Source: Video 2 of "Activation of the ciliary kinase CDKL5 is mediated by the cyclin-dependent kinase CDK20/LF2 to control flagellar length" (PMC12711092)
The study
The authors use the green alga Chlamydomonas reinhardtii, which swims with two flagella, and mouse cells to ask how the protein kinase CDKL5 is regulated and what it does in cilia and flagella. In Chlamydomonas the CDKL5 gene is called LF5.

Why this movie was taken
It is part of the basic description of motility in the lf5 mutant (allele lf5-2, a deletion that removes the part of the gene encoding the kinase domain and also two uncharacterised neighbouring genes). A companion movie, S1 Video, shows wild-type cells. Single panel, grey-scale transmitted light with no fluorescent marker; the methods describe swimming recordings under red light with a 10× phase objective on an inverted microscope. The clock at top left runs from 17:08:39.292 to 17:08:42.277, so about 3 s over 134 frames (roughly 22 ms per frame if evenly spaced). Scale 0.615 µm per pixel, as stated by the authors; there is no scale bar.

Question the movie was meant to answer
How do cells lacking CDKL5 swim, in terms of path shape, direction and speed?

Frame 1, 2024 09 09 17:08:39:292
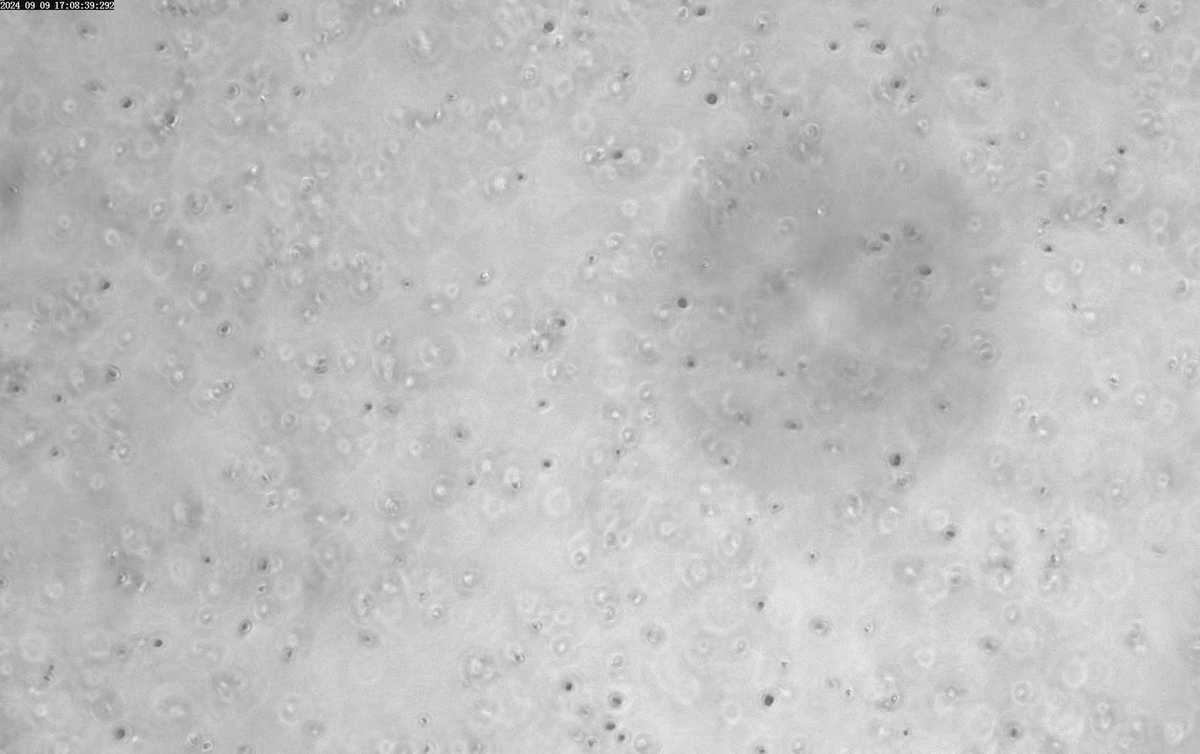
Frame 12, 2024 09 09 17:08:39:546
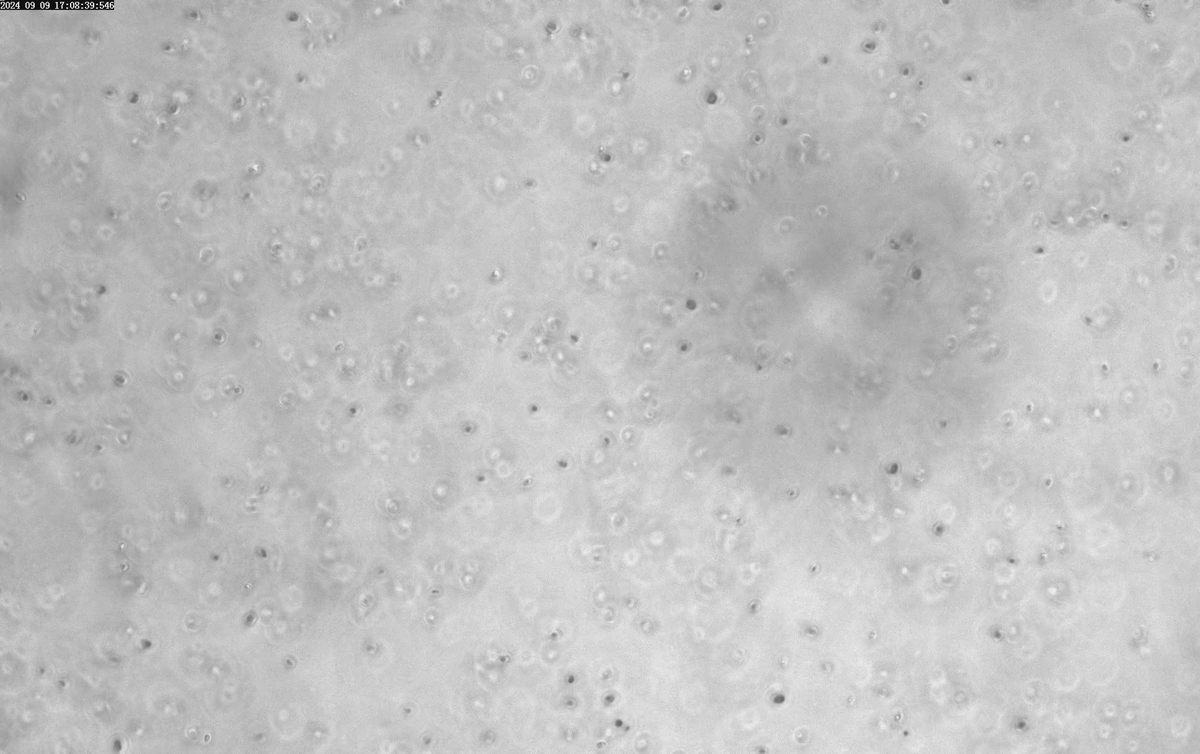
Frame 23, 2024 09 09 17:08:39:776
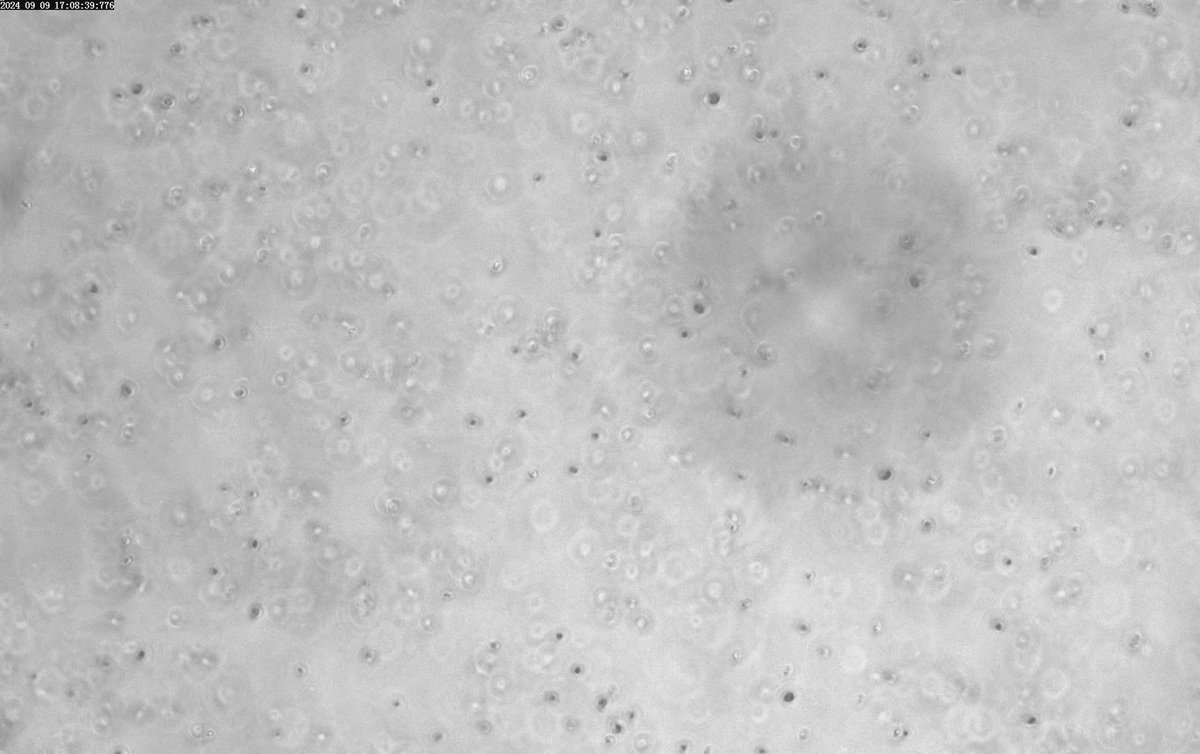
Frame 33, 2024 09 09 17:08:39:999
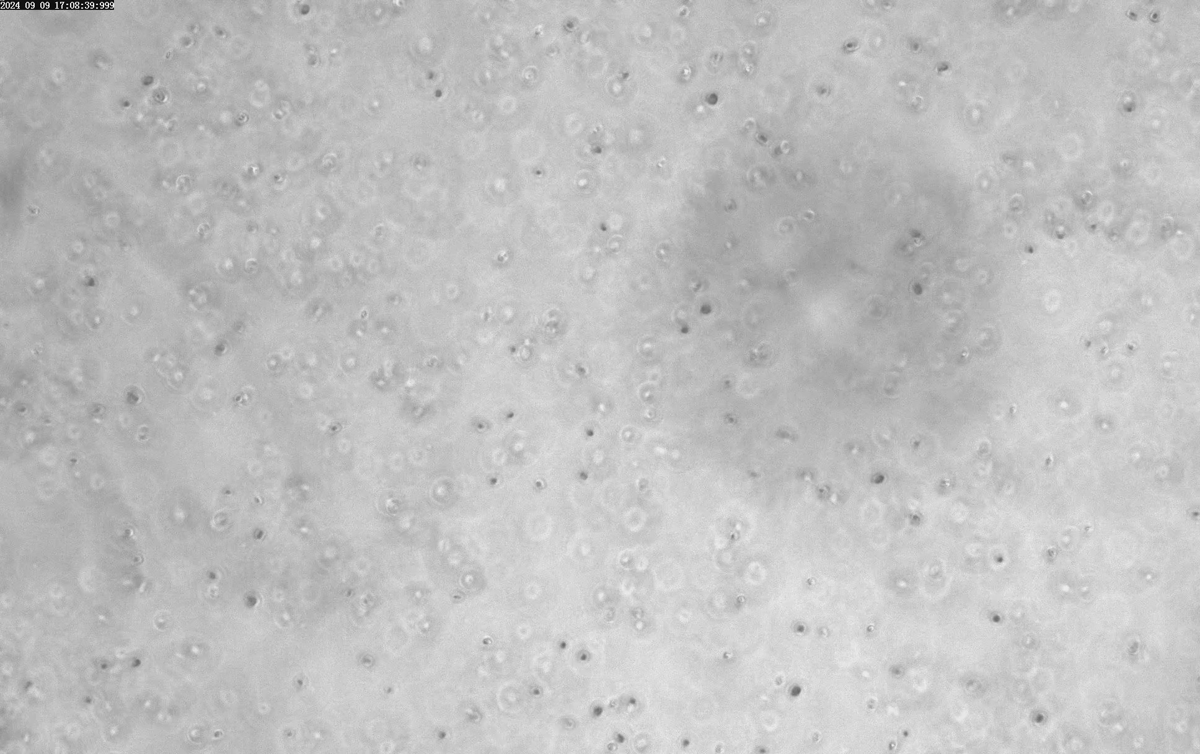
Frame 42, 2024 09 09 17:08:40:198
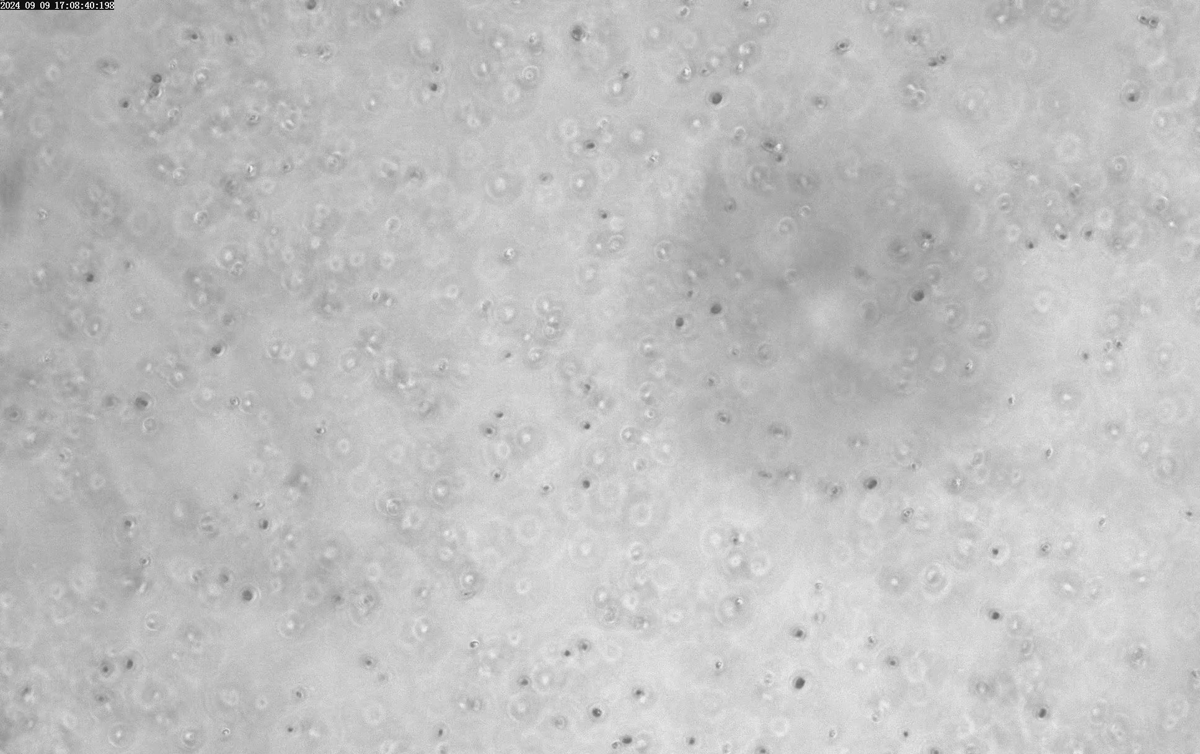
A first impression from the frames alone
One cell swims slowly but almost straight, so slowness and crookedness can be separate. This cell stays sharp in every sampled frame and covers roughly 105 µm in 3 s, about 35 µm/s, estimated by eye from the close-ups using the enlarged scale of the notes. No side-to-side weave beyond about a micrometre or two is visible, and net advance is about 0.96 of the path. It is as slow as its weaving neighbours without losing distance to loops. Its low speed therefore cannot be explained by a wide helix; weak or slow strokes alone must suffice here (inference). If the two defects vary independently between cells, they may have different causes, such as low beat output for speed and flagellar imbalance for curvature.

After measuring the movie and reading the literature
Some mutant algae swim slowly but nearly straight
In one movie of algae lacking the CDKL5 kinase, 6 of 114 tracks are both slow and nearly straight (1 of 160 in normal algae), so a corkscrew path is not needed for a mutant cell to be slow; the cause was not tested.

A Chlamydomonas cell rolls as it swims, and imbalance between its two flagella turns a straight path into a helix. Cells lacking CDKL5 are described as slow and tightly helical. The first reader saw one that was slow but straight. What could not be tested comes first: no flagella are resolved, so the cause of any difference between cells is inference, and there is only one such mutant movie.

The observation holds with a correction. Followed in all 134 frames, the cell advanced 104 um along 110 um in 2.985 s, 37 um/s, net/path 0.94, over twelve tracking settings. The scale, 0.992 um per decoded pixel, is inferred and reproduces the paper's speeds. Short-scale weave is 0.44 um rms, lowest of 60 long mutant tracks. Yet the path is a shallow S with a 50 degree heading drift, about ten tracks are straighter over the whole movie, and a slow, long-pitch helix is not excluded. Flow and steep swimming are unlikely.

Six of 114 mutant tracks, against 1 of 160 wild-type, are straight and below 45 um/s; the mutant count runs from 9 to 3 as the straightness cutoff rises, and 3 of 60 stay straight in both halves. Straight mutant tracks have median 51 um/s against 108 for straight wild type, at n=18 and 122. So winding is not needed for slowness.

Independence is not shown. Straighter mutants are faster (rho 0.52). Simulated helices with no true link give 0.66 through projection alone, but after helix correction 0.48 remains. Helix radius itself does not predict speed. 'Partly separable' is the limit. Large bodies are slightly slower but not straighter.

The likely, untested reading is low flagellar output in most cells plus variable imbalance. My aliased beat estimates gave it no support, and ic97 and ida1, slow and poorly coordinated yet straighter than wild type, warn against asynchrony as the sole cause of crookedness.

Much is implied in print: speed was measured along the path, Fig 2B shows some near-straight mutant paths, Fig 2E shows synchrony varying between cells, and a model ties straightness to equal flagellar forces. S3 Fig adds nothing on paths. What remains new is the track-by-track spread within this one strain, which also lacks two neighbouring genes.

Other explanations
1. Large body (drag). For: target area 55th of 60; area against speed rho -0.28, p=0.002; ids 39, 47 and 65 of the six slow straight tracks are large. Against: 8 of 15 large tracks weave, 4 are straight; area against straightness rho -0.12. May slow this cell, does not explain straightness; 0.15 as main cause. Area also depends on focus.
2. Long-pitch helix seen for only 3 s. For: S shape, 50 deg drift, fitted radius 2.8 um. Against: short-scale weave lowest of 60. Not excluded; 0.3 as a description, and it would weaken 'straight' but not 'unwound compared with neighbours'.
3. One common defect: speed and straightness fall together. For: rho 0.52, and 0.48 after helix correction. Against: radius does not predict speed; straight cells still at half wild-type speed. 0.3.
4. Wall-guided swimming. Untested, plane depth unknown; 0.1.
5. Steep swimming in depth. Against: checks. 0.03.
6. Passive drift. Against: a check. 0.01.
7. Tracking artefact. Against: 12 settings. Under 0.01.

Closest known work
NEAREST: PMC11656769 (opened): ic97, bop5 and ida1 swim slowly yet straighter than wild type (ic97 121 against 161 um/s, trajectory width 14.0 against 19.4 um; ida1 79 um/s, 9.0 um), with low beat frequency and poor coordination. Same: slowness without crookedness. Differs: between strains. Left as new here: only the track-to-track spread within one lf5 population.
PMC7617974 (opened): model; equal flagellar forces give a linear rolling path, a 1% difference a helix. Same: straightness set by balance. Differs: theory and wild type.
PMC5349678 (opened): oda3-6 53 against 123 um/s; straightness not in passages read.
PMC7006616 (opened): automated tracking, speed histograms; no speed-straightness relation in passages read.
PMC7616080 (search result only): ptx1 switches between in-phase and antiphase beating.
Tam et al. 2013 (first lf5 paper) not found; quoted in the source as 'move erratically and slowly'.

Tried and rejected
Claim of independence: dropped, because straightness still correlates with helix-corrected speed. Treating that correlation as proof of a common defect: also dropped, because projection alone can give rho 0.66 in simulation. Whole-track helix radius for the target: poorly identified. Darkness as a depth ruler: 1.7% per um, too weak. Beat frequency from fore-aft jitter: many wild-type peaks at 50-60 Hz (Fig 2D about 52), so it partly works, but there is a 22.3 Hz codec line and aliasing; the target's 21.2 Hz peak (0.23 against 99% null 0.16) is tentative. S5 and S6: too short. Checks: irrelevant papers.

